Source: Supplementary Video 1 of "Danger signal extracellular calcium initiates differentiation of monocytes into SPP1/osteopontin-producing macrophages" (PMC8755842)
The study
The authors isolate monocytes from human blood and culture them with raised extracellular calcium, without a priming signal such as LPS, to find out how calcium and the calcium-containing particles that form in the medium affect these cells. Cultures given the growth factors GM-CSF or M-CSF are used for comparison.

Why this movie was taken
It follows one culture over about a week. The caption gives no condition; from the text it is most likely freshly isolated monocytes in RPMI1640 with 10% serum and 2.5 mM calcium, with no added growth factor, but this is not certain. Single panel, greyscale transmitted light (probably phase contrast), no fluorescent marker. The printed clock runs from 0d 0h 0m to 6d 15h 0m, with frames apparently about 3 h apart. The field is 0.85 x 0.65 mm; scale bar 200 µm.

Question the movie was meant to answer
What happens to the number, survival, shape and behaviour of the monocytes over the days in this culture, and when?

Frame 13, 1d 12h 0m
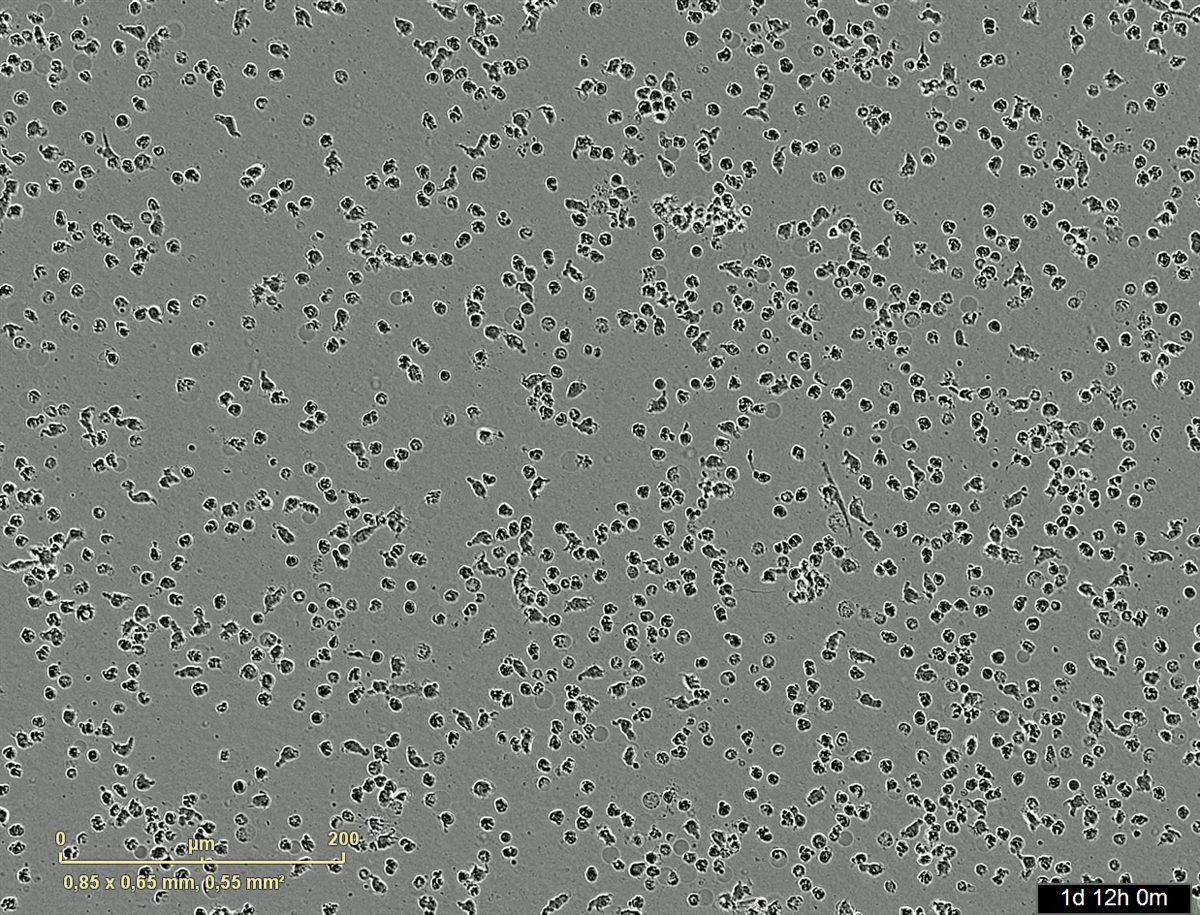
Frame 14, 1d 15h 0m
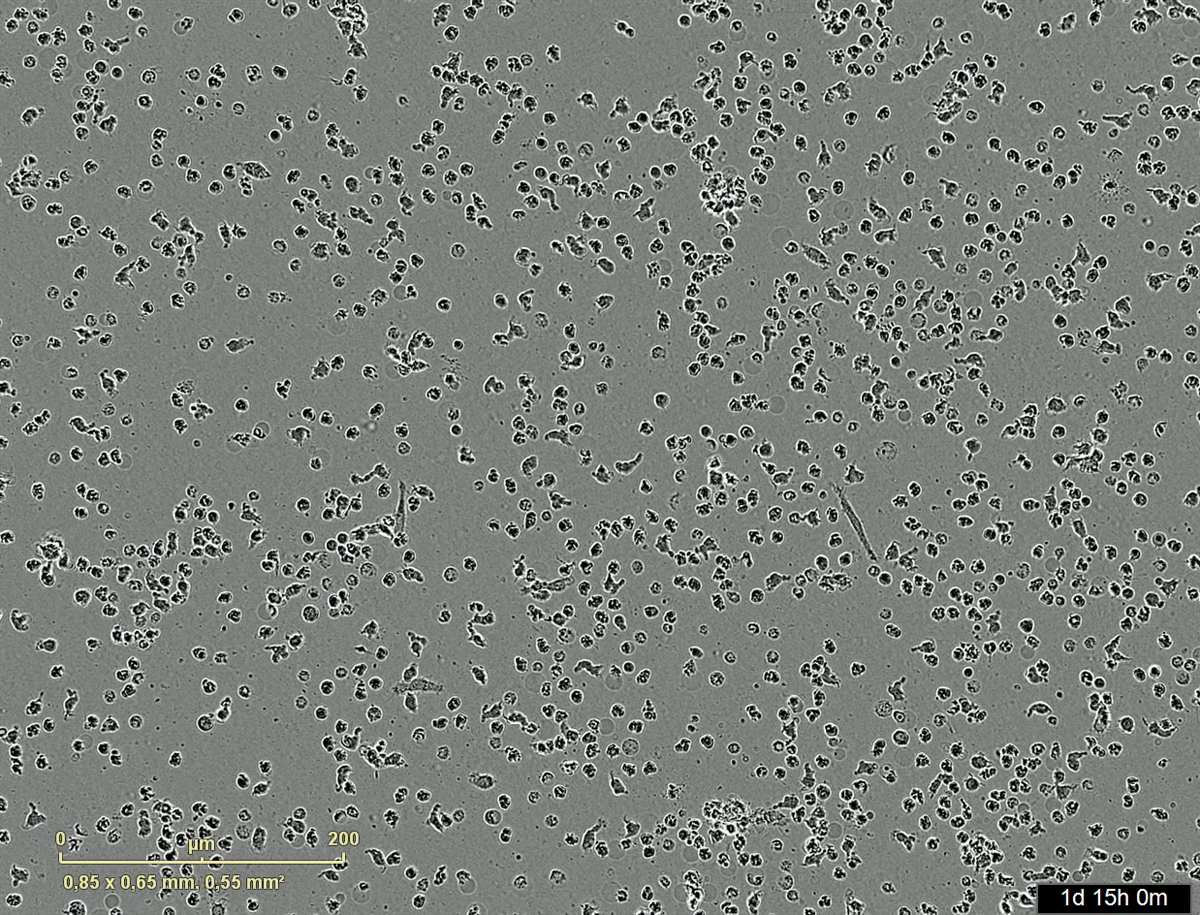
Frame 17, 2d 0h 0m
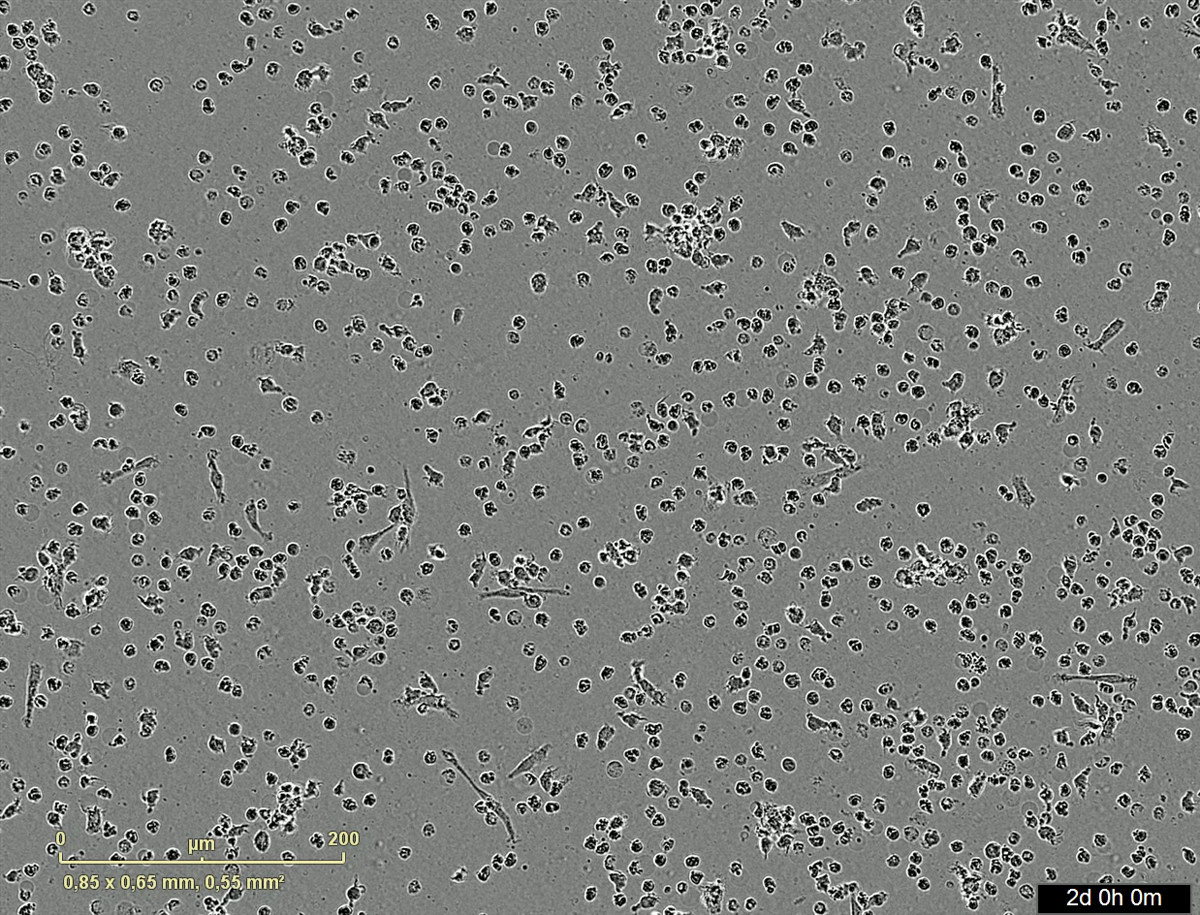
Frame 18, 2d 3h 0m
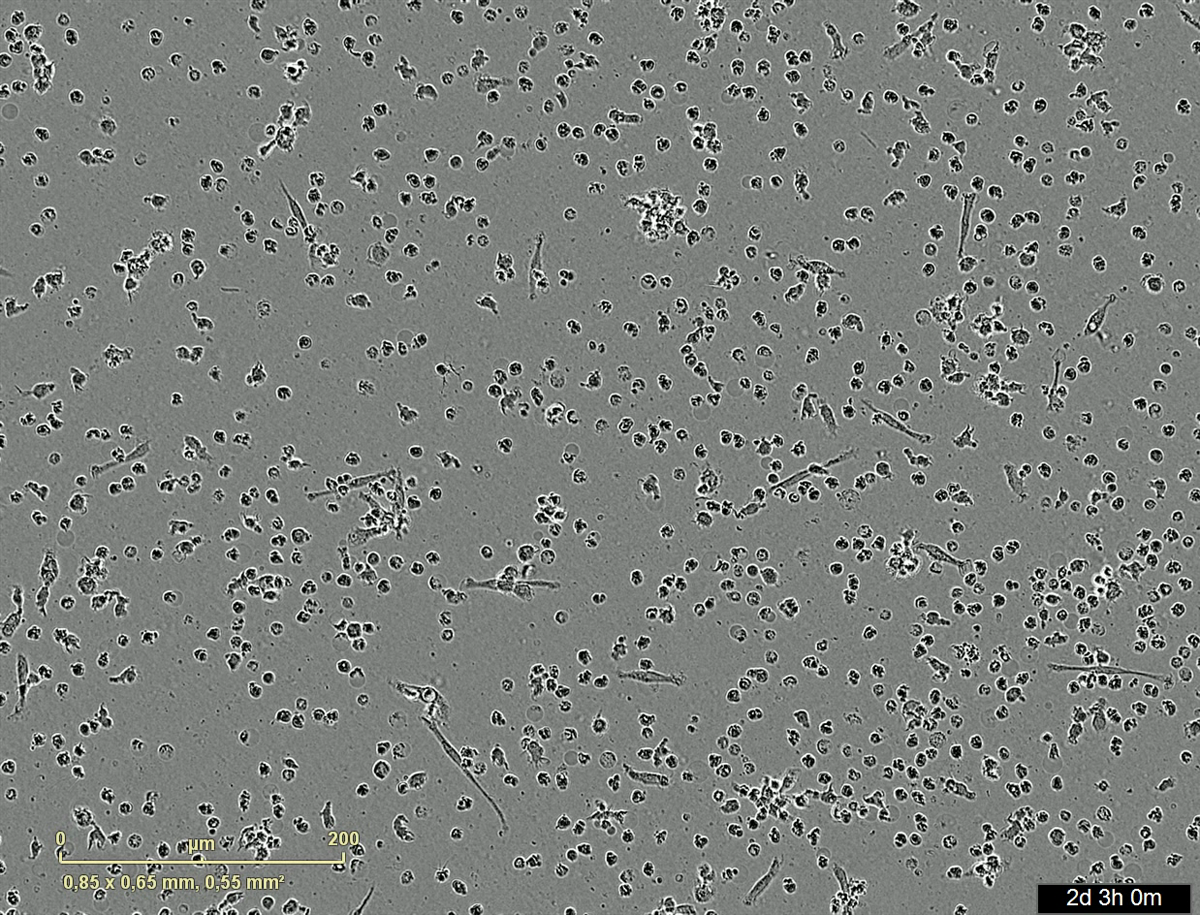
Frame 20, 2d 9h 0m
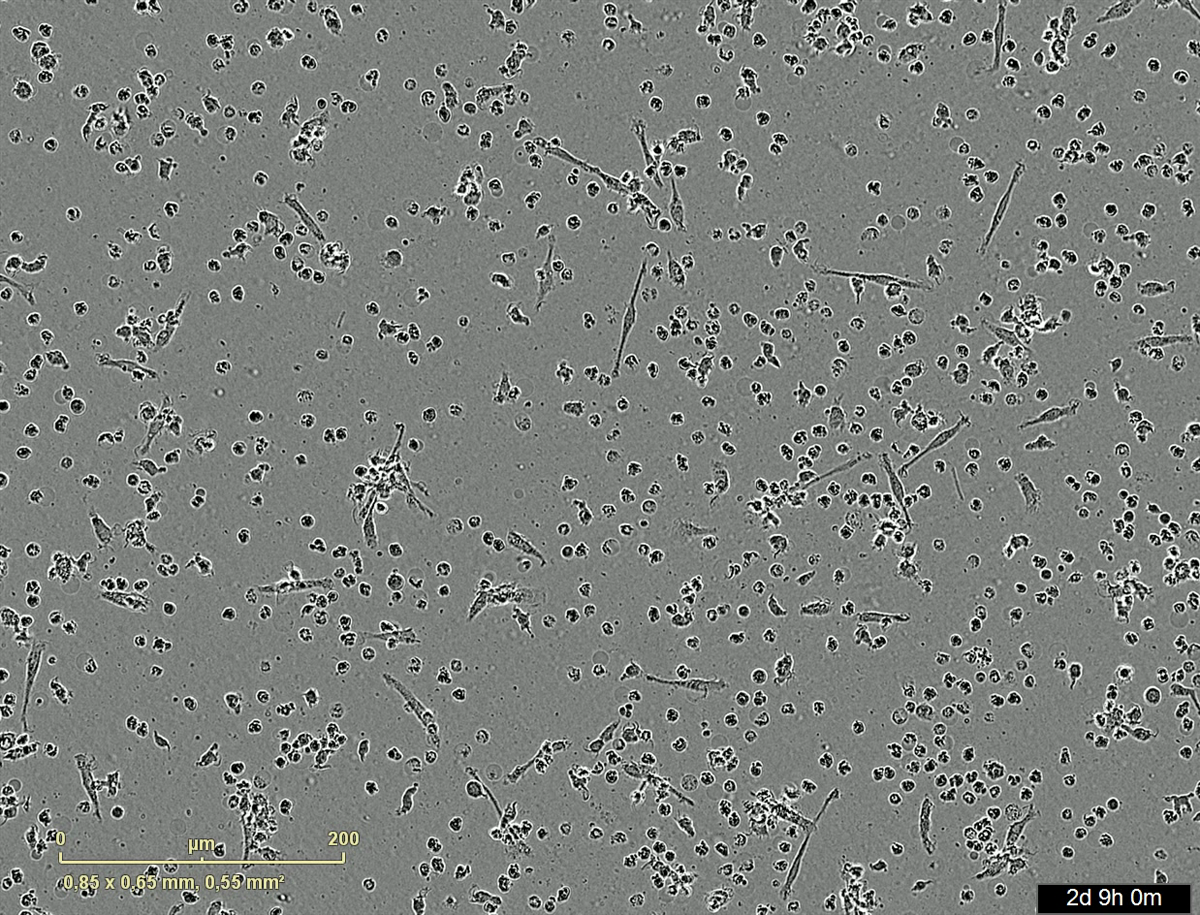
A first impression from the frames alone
Monocyte loss and lasting elongation begin together after about 36 quiet hours. Seen: round cells stay near starting density through 1d 12h. They then fall from about 1,000 to about 580 by 2d 12h and about 290 by 3d 9h, while spindles rise from almost none to 30 or more and then about 100. Known: monocytes without growth factor usually die within days, and macrophage differentiation usually needs M-CSF or GM-CSF. Inference: one delayed trigger may kill some cells and convert others. It could be particle load, depletion of a serum factor, or signals such as IL-1 or ATP from lysed neighbours. Death of the majority might be what supports the minority. The movie has no control and its condition is only probable, so calcium is not shown to be the cause.

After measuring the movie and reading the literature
Monocytes die off as survivors become spindles
In one week-long culture, round monocytes are gradually lost from about 30-37 hours while long spindle cells appear from about 33-42 hours and become common after 48; the paper already reports early death and needle-shaped survivors, and a shared trigger is untested.

The cause cannot be tested here: there is one culture, no control movie, no death dye, and one frame every 3 h. What can be checked is timing.

The broad picture is real. A dense layer of round monocytes is lost over days two to four while long spindle cells appear and last. Template matching gives 1,233 round cells at 30 h, 906 at 48 h, 714 at 60 h and 399 at 81 h, and a second detector also falls. A texture classifier finds no spindles in seven held-out frames before 36 h, then 1 at 36 h, 11 at 54 h and 34 at 69 h; it finds about half of those seen by eye.

The stronger claim, a joint start after 36 quiet hours, is only partly right. Loss is gradual: 5 of 9 flat-baseline fits place onset at 29.5-31.5 h and 6 of 9 sloped fits at 35.5-37.5 h, with the rest earlier. The automatic spindle curve bends at 49-53 h, but by eye a few spindles are present from 33-42 h, so a near-simultaneous start is not excluded. The first day is not quiet. Cells polarise, clump and shed fragments within hours, and pale balloon-like remnants are seen by eye at about 21 h. Their onset is less certain, because the field jumped at 15-18 h and an automatic detector failed.

That jump, about 344 pixels and reversed after 93 h, does not explain the fall, which lies within one position.

The best explanation is ordinary, and inferred: monocytes lacking growth factor die by default, while calcium and its particles rescue and differentiate a minority. The paper reports death within two days without calcium, 57% viability on day 2 with calcium, 27.6% yield on day 7 and needle-shaped survivors. Its lysosome changes at 3 h, transcription factors at day 1 and SPP1 at day 1 come before spindles are common, so a trigger at 36 h is not needed.

Whether dying cells help survivors is unanswered. Across 35 tiles, loss fraction did not predict spindles (rho 0.01), but denser tiles lost a larger share (rho 0.44) and had more spindle signal (rho 0.35), which may be biology or crowding. Spindle cells from human monocytes are also known from fibrocyte cultures.

What remains new is an hour-scale timetable from one culture, a modest refinement of a reported result.

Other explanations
(1) One delayed trigger at about 36 h that both kills and converts: about 10%. For: both curves bend within about a day and simultaneous onset is not excluded. Against: gradual loss, fragments on day 1, day-1 molecular programme in the paper. Needed test (dense tracking, death blockade) cannot be run.
(2) Dying cells help the survivors (efferocytosis, IL-1, ATP, autocrine M-CSF): about 10%. For: some early spindles touch clumps; loss and spindles both track initial density. Against: no tile correlation between loss fraction and spindles, which cannot exclude a diffusible signal. Needed test (conditioned medium, receptor block) cannot be run.
(3) Pyroptosis-like lysis: ghosts look lytic, and calcium/CPP death is reported, but in LPS-stimulated monocytes. Secondary necrosis looks the same. Cannot tell.
(4) Apparent loss by detachment or clearance: likely sets when bodies vanish, so loss times are not death times. The field jump is excluded for 18-93 h.
(5) Outgrowth of contaminating fibroblasts: unlikely; the paper reports one or no division and spindles appear scattered over the field.

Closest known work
PMC8755842 (source, opened) is nearest: same early death and needle-shaped survivors. What is left as new is only an hour-scale timetable and day-1 ghosts from one culture.
PMC7447633 (opened, selected passages): calcium/CPP causes IL-1beta release and death in LPS-stimulated monocytes at 16 h; differs by LPS, and no differentiation in the passages read.
PMC2841180 (opened, selected passages): monocytes and PBMC become spindle-shaped fibrocytes, appearing after a few days and peaking at day 6 without serum or day 12 with serum; slower, and no raised calcium mentioned in the passages read.
PMC3245220 (search result only): M-CSF promotes mononuclear phagocyte survival.
PMC4490561 (search result only): time-lapse of monocyte apoptosis with fragmenting protrusions.
No search hit described a single delayed trigger for both death and elongation.

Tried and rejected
Component-shape spindle detector: halos merge, unusable. Oriented-line filter alone: rows of round cells give false spindles early, replaced by the random forest. A check gave no output; a check failed on a missing module. Ghost template detector failed its positive control, so its near-zero counts are not used. Frame-to-frame correlation of spindle gain with round-cell loss was near zero (r -0.05), too noisy at 3 h to decide. Single-cell tracking is not possible at 3 h. The field jump as the cause of the loss was rejected. A firm 5-15 h lag of spindles behind loss was considered and withdrawn, because the spindle classifier misses faint early cells.

